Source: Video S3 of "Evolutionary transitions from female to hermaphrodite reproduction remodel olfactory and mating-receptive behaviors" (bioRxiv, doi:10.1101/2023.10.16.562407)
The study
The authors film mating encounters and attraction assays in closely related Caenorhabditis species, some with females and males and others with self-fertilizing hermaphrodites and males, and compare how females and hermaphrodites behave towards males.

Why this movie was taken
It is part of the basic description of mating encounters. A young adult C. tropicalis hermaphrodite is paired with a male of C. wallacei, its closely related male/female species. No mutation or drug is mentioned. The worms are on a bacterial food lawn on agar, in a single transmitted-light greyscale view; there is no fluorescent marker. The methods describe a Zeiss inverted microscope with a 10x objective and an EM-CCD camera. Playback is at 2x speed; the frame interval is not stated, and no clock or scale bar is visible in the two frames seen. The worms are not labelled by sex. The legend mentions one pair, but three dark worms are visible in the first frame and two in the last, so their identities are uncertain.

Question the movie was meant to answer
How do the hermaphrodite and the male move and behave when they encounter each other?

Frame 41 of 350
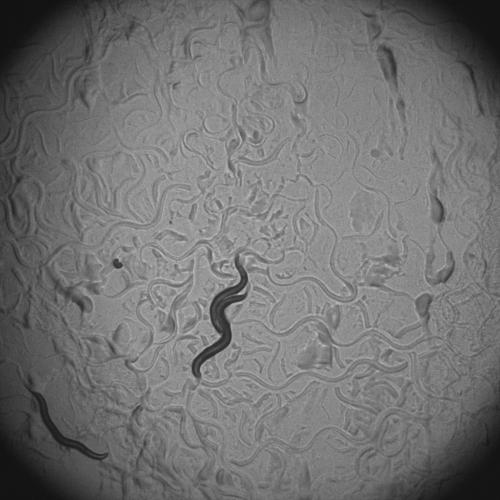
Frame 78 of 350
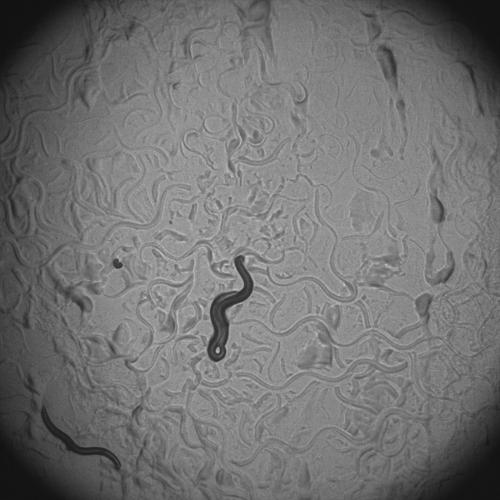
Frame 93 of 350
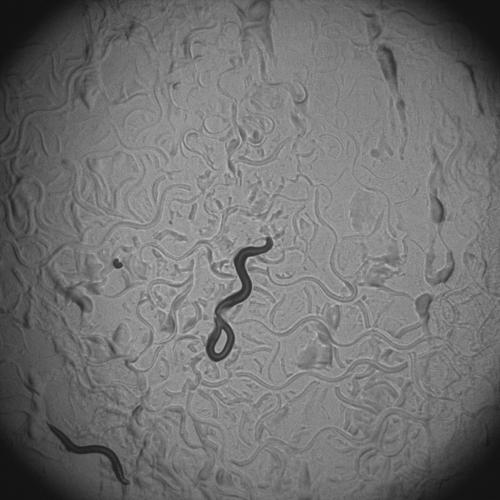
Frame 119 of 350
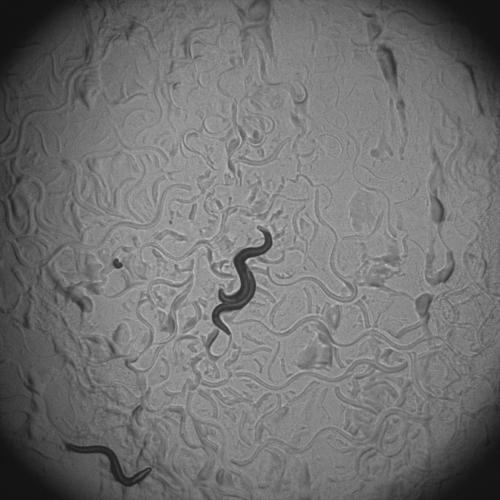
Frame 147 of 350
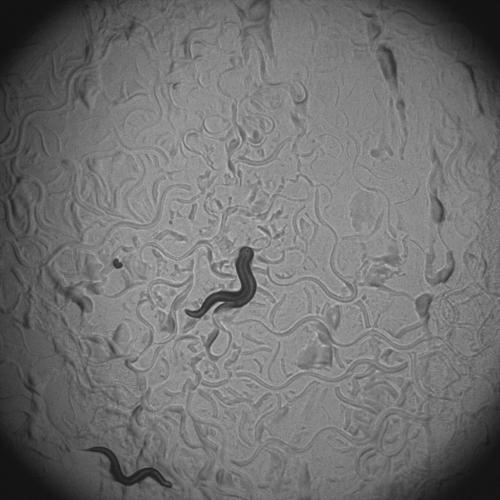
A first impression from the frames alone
On three of four passes the hermaphrodite moves opposite to the male's scanning; the only pass on which she moves with him is the one on which he stops sliding. Frames: as his leading end travels from her tail to her head (about 16-78) she begins to reverse. As it travels from head to tail (about 100-161) her reversal ends and she runs forward. On his next tail-to-head pass (about 172-210) she reverses again. On the last tail-to-head pass (about 280-310) she goes forward, and he then settles at a fixed place. Inference: opposing motion adds to his sliding speed and would shorten the time his tail spends over the vulva, so direction choice, not speed alone, may be an evasive tactic. A simpler account from C. elegans is the touch reflex: anterior touch drives reversal and posterior touch drives forward movement. That fits the forward run poorly separated from his arrival at her rear, but not the reversal near 181, when his end was still toward her rear, nor the final forward run. Passive reaction to his thrust is a third option. One pair and four passes could coincide by chance.

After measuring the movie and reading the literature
Moving against the male's scan: not shown
On four of five passes in one filmed pair the hermaphrodite crawled mostly opposite to the male tail sliding along her, but the match was no better than time-shifted data and a receptive female in another movie did the same, so a special evasive tactic is not shown.

What is missing comes first: a direction rule needs many tracked pairs, touch-insensitive and sperm-depleted mates, and an artificial moving touch. None is available. The tests that could be run went against the tactic.

The pair is resolvable. The darker worm with a pointed tail is taken as the C. tropicalis hermaphrodite, and the paler worm, which leads with its tail, as the C. wallacei male. Registration shows no drift. From hand-read midlines she pauses or edges forward to about frame 34, reverses to 94, stalls, runs forward at 118-174, reverses at 178-240 and goes forward to the end.

So the bouts described by the first reader exist, with two corrections. There are five passes: after coiling at her head the male appears to move head-first, and his tail slides towards her rear at 240-268 while she goes forward. And on each of the first three passes she starts still or moving with him. Four of five passes are mostly opposite; the last is wholly the same, and on it his tail does settle at 0.33-0.44 body lengths from her head.

Four of five could be chance (sign p = 0.19). Shifting her record in time gives as much opposition in 36% of shifts, 13-45% with jittered limits; a simulated perfectly opposing animal gives 0.3%. With his motion measured over the agar where the tip is visible, 48 frames are opposite and 76 the same, 30 if the settled period is dropped. A receptive C. wallacei female in Video S1 shows 32 opposite and 12 same, so the pattern is not special to a resisting hermaphrodite. Evidence on the other side: counting both movies, 6 of 7 passes are mostly opposite (p = 0.06), so a weak general bias is possible.

The causes are untested. Passive pushing is unlikely, since she moves against an advancing tail. A touch reflex set by his tail position fits none of four onsets clearly, though his body touches her elsewhere. The forward burst as his tail passes mid-body resembles known escape from vulval contact, but contact is not resolved.

The source paper reports vigorous escape in this pairing and small forward and reverse movements in females; Figure 1B draws direction arrows, and Figure 5 plots attraction only. The nearest opened paper measures contact-evoked speed, not direction. What remains is ordinary evasive locomotion with an unproven direction relation.

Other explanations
1. Direction choice as hermaphrodite evasion (about 8%). For: 4 of 5 passes. Against: P5 wholly same, P1-P3 start same or still, time-shift 0.36, present in the receptive female.
2. General opposing response to a sliding touch, in females and hermaphrodites alike (about 12%). For: 6 of 7 passes in two movies. Against: p = 0.06, time-shift test negative, P5.
3. Simple touch reflex set by his tail position (about 6%): anterior touch gives reversal, posterior gives forward. Against: reversals began with his tail at about 0.5-0.65 L (P1) and about 0.9 L (P3); forward runs began at about 0.33-0.4 L (P2) and <=0.19 L (P4), so 0 of 4 onsets fit clearly. His body touches her elsewhere; P3 is the cleanest exception because her head was free.
4. Passive pushing (<4%): in P3 she moves against the advancing tail; at 160-174 she makes full body waves with him behind her.
5. Drift or splicing (<1%): a check.

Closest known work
Nearest opened: PMC12843523 (Suo 2026; methods and introduction read, results partly): C. elegans hermaphrodites speed up on male contact, dependent on self-sperm, absent in gonochoristic females. Same: contact-evoked avoidance. Differs: centroid speed; direction against scanning not scored in the parts I read.
PMC3789810 (keyword): mec-3/mec-4 touch mutants mate more often. Same: touch needed to resist. Differs: mating frequency, not direction.
PMC9802279 (keyword): male PCA neuron reports relative sliding. Same: sliding is the quantity. Differs: male side.
PMC3618225 (keyword): says hermaphrodites often dart or move during mating attempts. Differs: male circuit.
The source preprint cites earlier C. elegans reports of forward sprinting at vulval contact; not opened. What would be left as new is only the direction relation, which is not established.

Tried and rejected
Drift or splicing. Automatic separation of the worms fails in contact. My first idea that 208-268 was another tail-first turn round her head: rejected because the coil unwinds as it formed and the hook at 256-268 later trails as the head end. My idea that all her switches happen with his tail at the vulva: rejected by positions 0.5-0.65, 0.33-0.4, 0.9, <=0.19 L. Agar-coordinate scoring did not rescue the rule: 48 opposite, 76 same, or 48 to 30 without 294-340. Searches for direction-matched evasion found nothing. Limits: hand-read points, hidden tail tips, short midlines in some frames, sex inferred from size and form.

